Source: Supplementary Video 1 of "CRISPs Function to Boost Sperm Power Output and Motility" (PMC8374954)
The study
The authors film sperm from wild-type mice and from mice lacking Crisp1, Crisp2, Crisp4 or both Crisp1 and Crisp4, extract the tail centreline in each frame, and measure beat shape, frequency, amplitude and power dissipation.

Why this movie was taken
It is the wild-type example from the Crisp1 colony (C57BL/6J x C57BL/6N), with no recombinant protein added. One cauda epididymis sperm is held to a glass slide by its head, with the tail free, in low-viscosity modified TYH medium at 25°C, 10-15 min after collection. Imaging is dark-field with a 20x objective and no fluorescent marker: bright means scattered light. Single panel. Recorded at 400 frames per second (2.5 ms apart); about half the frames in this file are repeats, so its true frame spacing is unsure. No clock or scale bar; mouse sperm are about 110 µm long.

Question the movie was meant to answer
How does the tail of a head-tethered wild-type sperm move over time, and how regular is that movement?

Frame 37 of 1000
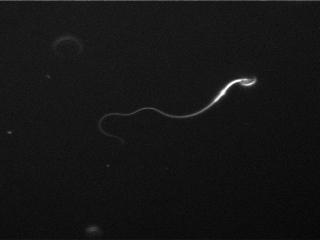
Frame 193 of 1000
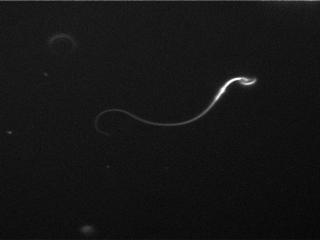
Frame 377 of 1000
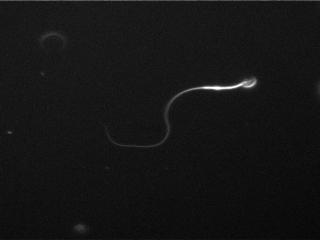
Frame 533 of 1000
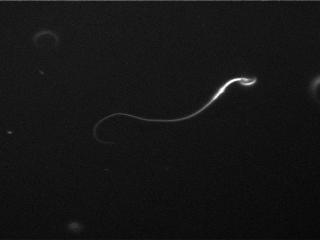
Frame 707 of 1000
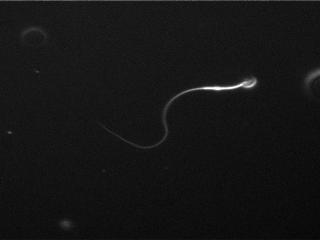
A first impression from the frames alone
Long, deep arches follow beats with a small arch and are followed by another small one, as if the base remembers earlier beats. In the kymograph, arch size is not scattered at random. The arches shrink to a minimum near 163, 317 and 655, and the next arch in each case is oversized (near 215, 366 and 696). The reverse swings near 150-185, 304-336 and 641-673 also look a little deeper than average. After the oversized arches near 92, 215 and 696, and the ordinary-length large one near 620, the next arch is clearly smaller. This resembles a slow modulation or a build-up and release across several beats, not independent switching noise. The notes describe longer and larger arches but not this ordering. A counterexample exists: the small arch near 730 is followed by an ordinary one. Possible causes are slow calcium or dynein-bias changes, elastic strain stored at the tether, or coupling from extra distal bends back to the base.

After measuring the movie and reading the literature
No firm memory between beats; two late reversals
In one tethered mouse sperm, 2 of 26 measured upswings at the tail base went on almost twice as long as usual and made the biggest bends, but the impression that each beat depends on the size of the one before rests on those two and was not seen in five other cells, most of them too short to test it well.

What cannot be settled comes first. With 27 beats from one cell an alternation of -0.5 would be found 71% of the time and one of -0.3 only 30%, and the raw recordings, calcium and tether force were not available. Weak memory is therefore not excluded.

A sperm tail beats because bending at its base reverses twice per cycle. The first reader saw big basal arches following small ones, as though the base remembered earlier beats. Near the head, 3 of 3 named sequences are there: arches at 161, 315 and 653 are among the four smallest of 27, and the next ones rank 26, 27 and 24. They lie in smooth, unrepeated frames. Farther along, the next arches sink to ranks 14, 17 and 10, and with local bend the small arches and deep reverse swings are mostly ordinary.

As a rule for all beats, the order is weak: -0.35, p=0.075 near the head and -0.01, p=0.91 farther out. Some tests favour the reader, with p from 0.005 to 0.04, uncorrected. They rest on two beats: without 213 and 363 the correlation is -0.12, p=0.57, and no other pair of 325 does this. This shows dependence on two events; it does not prove that memory is absent.

What is seen in those two, 2 of 26 upswings, is a bend that goes on growing near the head for nearly twice the usual time, while the tail a little farther out halts. Near the head, arch size follows rise time closely (0.92, or 0.80 without the two). A late reversal is the natural reading; its cause is untested. Slow rotation at the tether may add to the trough pattern. A common distal trigger was judged by eye only: the two tails look different.

In 5 other movies none showed significant alternation, though only Videos 3 and 5 have a fair number of beats and even there power is low. One clear prolonged upswing occurs in Video 4, after ordinary beats, and one in the noisy trace of Video 9. Videos 4 and 9 gave positive period correlations on few beats, a hint of drift, not of this order.

The paper says beats vary and overlays shape cycles without order. Its method paper calls mouse sperm beating noisy with variable cycle times; memory across beats is known in Chlamydomonas. What is left is a small, ordinary addition: two prolonged bends in one wild-type cell.

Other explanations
1. Real short memory or build-up and release (about 15%). For: 3 of 3 named sequences at r=18; p=0.011 and 0.027 post hoc tests; prior size versus next rise -0.40 to -0.53. Against: carried by two beats of 26, fades with distance from the head, not in local tangent or bend, counterexamples at 125, 729, 745, 299, no significant negative lag-1 in 5 other movies. Power is limited: 71% for -0.5, 30% for -0.3 here.

2. Slow shift of mean direction or rocking at the tether (about 25% as a contributor, can coexist). For: an arch and the following trough move the same way (r=0.59); trough lag-1 0.32, p=0.045 at r=30 and 0.36, p=0.029 at r=42; the named trough ranks fall when local bend is used. Against: trough lag-1 is 0.15, p=0.31 at r=18; a rigid rotation would not make the inner part rise while the outer part halts. Tether motion was not separated from head beating (head-region brightness centroid SD 0.75 and 1.5 px).

3. Repeated, missing or spliced frames (under 3%). No repeats and continuous motion through both events. Only every second file frame was decoded; the time step is unknown.

4. Distal bends feeding back (about 10%). For: extra distal bend at 351. Against: smooth open tail at 201-209. Judged by eye on two events, not measured.

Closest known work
PMC8159377 (opened at passages; the same group's tethered mouse sperm method, 2021), the nearest: calls the motion periodic but noisy, with large variability in cycle times and natural fluctuations within a sample. Same: cell type, assay, irregular beats. Left over here: the count of 2 prolonged basal upswings in 26 and the dependence of apparent order on them; the passages read have no beat-order test.

PMC7616081 (opened at passages; Wan and Goldstein 2014): Chlamydomonas interbeat intervals are correlated and can recur, and period and beat area are strongly correlated. Same: memory across beats as a question, size tied to duration. Differs: alga, far longer series, interval memory shown; no interval correlation found in this cell.

PMC6249098 (abstract only): switching hypothesis for reverse bends. PMC10063217 (abstract only): curvature-controlled hysteretic sperm model. Neither tested here. Ma 2014 on phase and amplitude fluctuations was seen only as a citation in a check.

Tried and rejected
First reading that the base pauses: corrected, since at r=18 there is no plateau, only a longer rise; the halt is at r=42. 'Among the four deepest reverse swings' holds only at r=18.

Other tests: lags 1-4 for size, 1-3 for troughs, 1 for period. Lag-4 size 0.31, p=0.04 at r=18 falls to 0.10 at r=30 and 42; taken as chance among many tests. Trough to next peak is -0.28 (p=0.17) at r=18 but +0.43 (p=0.03) at r=42, opposite to the claim. Halves: -0.36, p=0.22 and -0.40, p=0.22, negative in both but underpowered; near 0 at r=42.

Other movies, both polarities: lag-1 size -0.12 to 0.41, none significantly negative; Video 5 reverse polarity 0.36, p=0.049 (positive). Trough versus rise is negative at p<0.05 in Video 3 (-0.52, p=0.008), Video 4 (-0.68, p=0.026) and Video 9 (-0.68, p=0.018), each in one polarity, but +0.58, p=0.016 in Video 5; deeper start means longer travel, so this is not memory by itself. Period lag-1 was positive in Video 4 (0.59, p=0.008, 10 beats) and Video 9 (0.44, p=0.03). These are uncorrected and hint at slow drift in period in those cells. Video 2 has too few beats; Video 9 tracking is weak.

Not runnable: true frame timing, raw recordings, calcium or force.

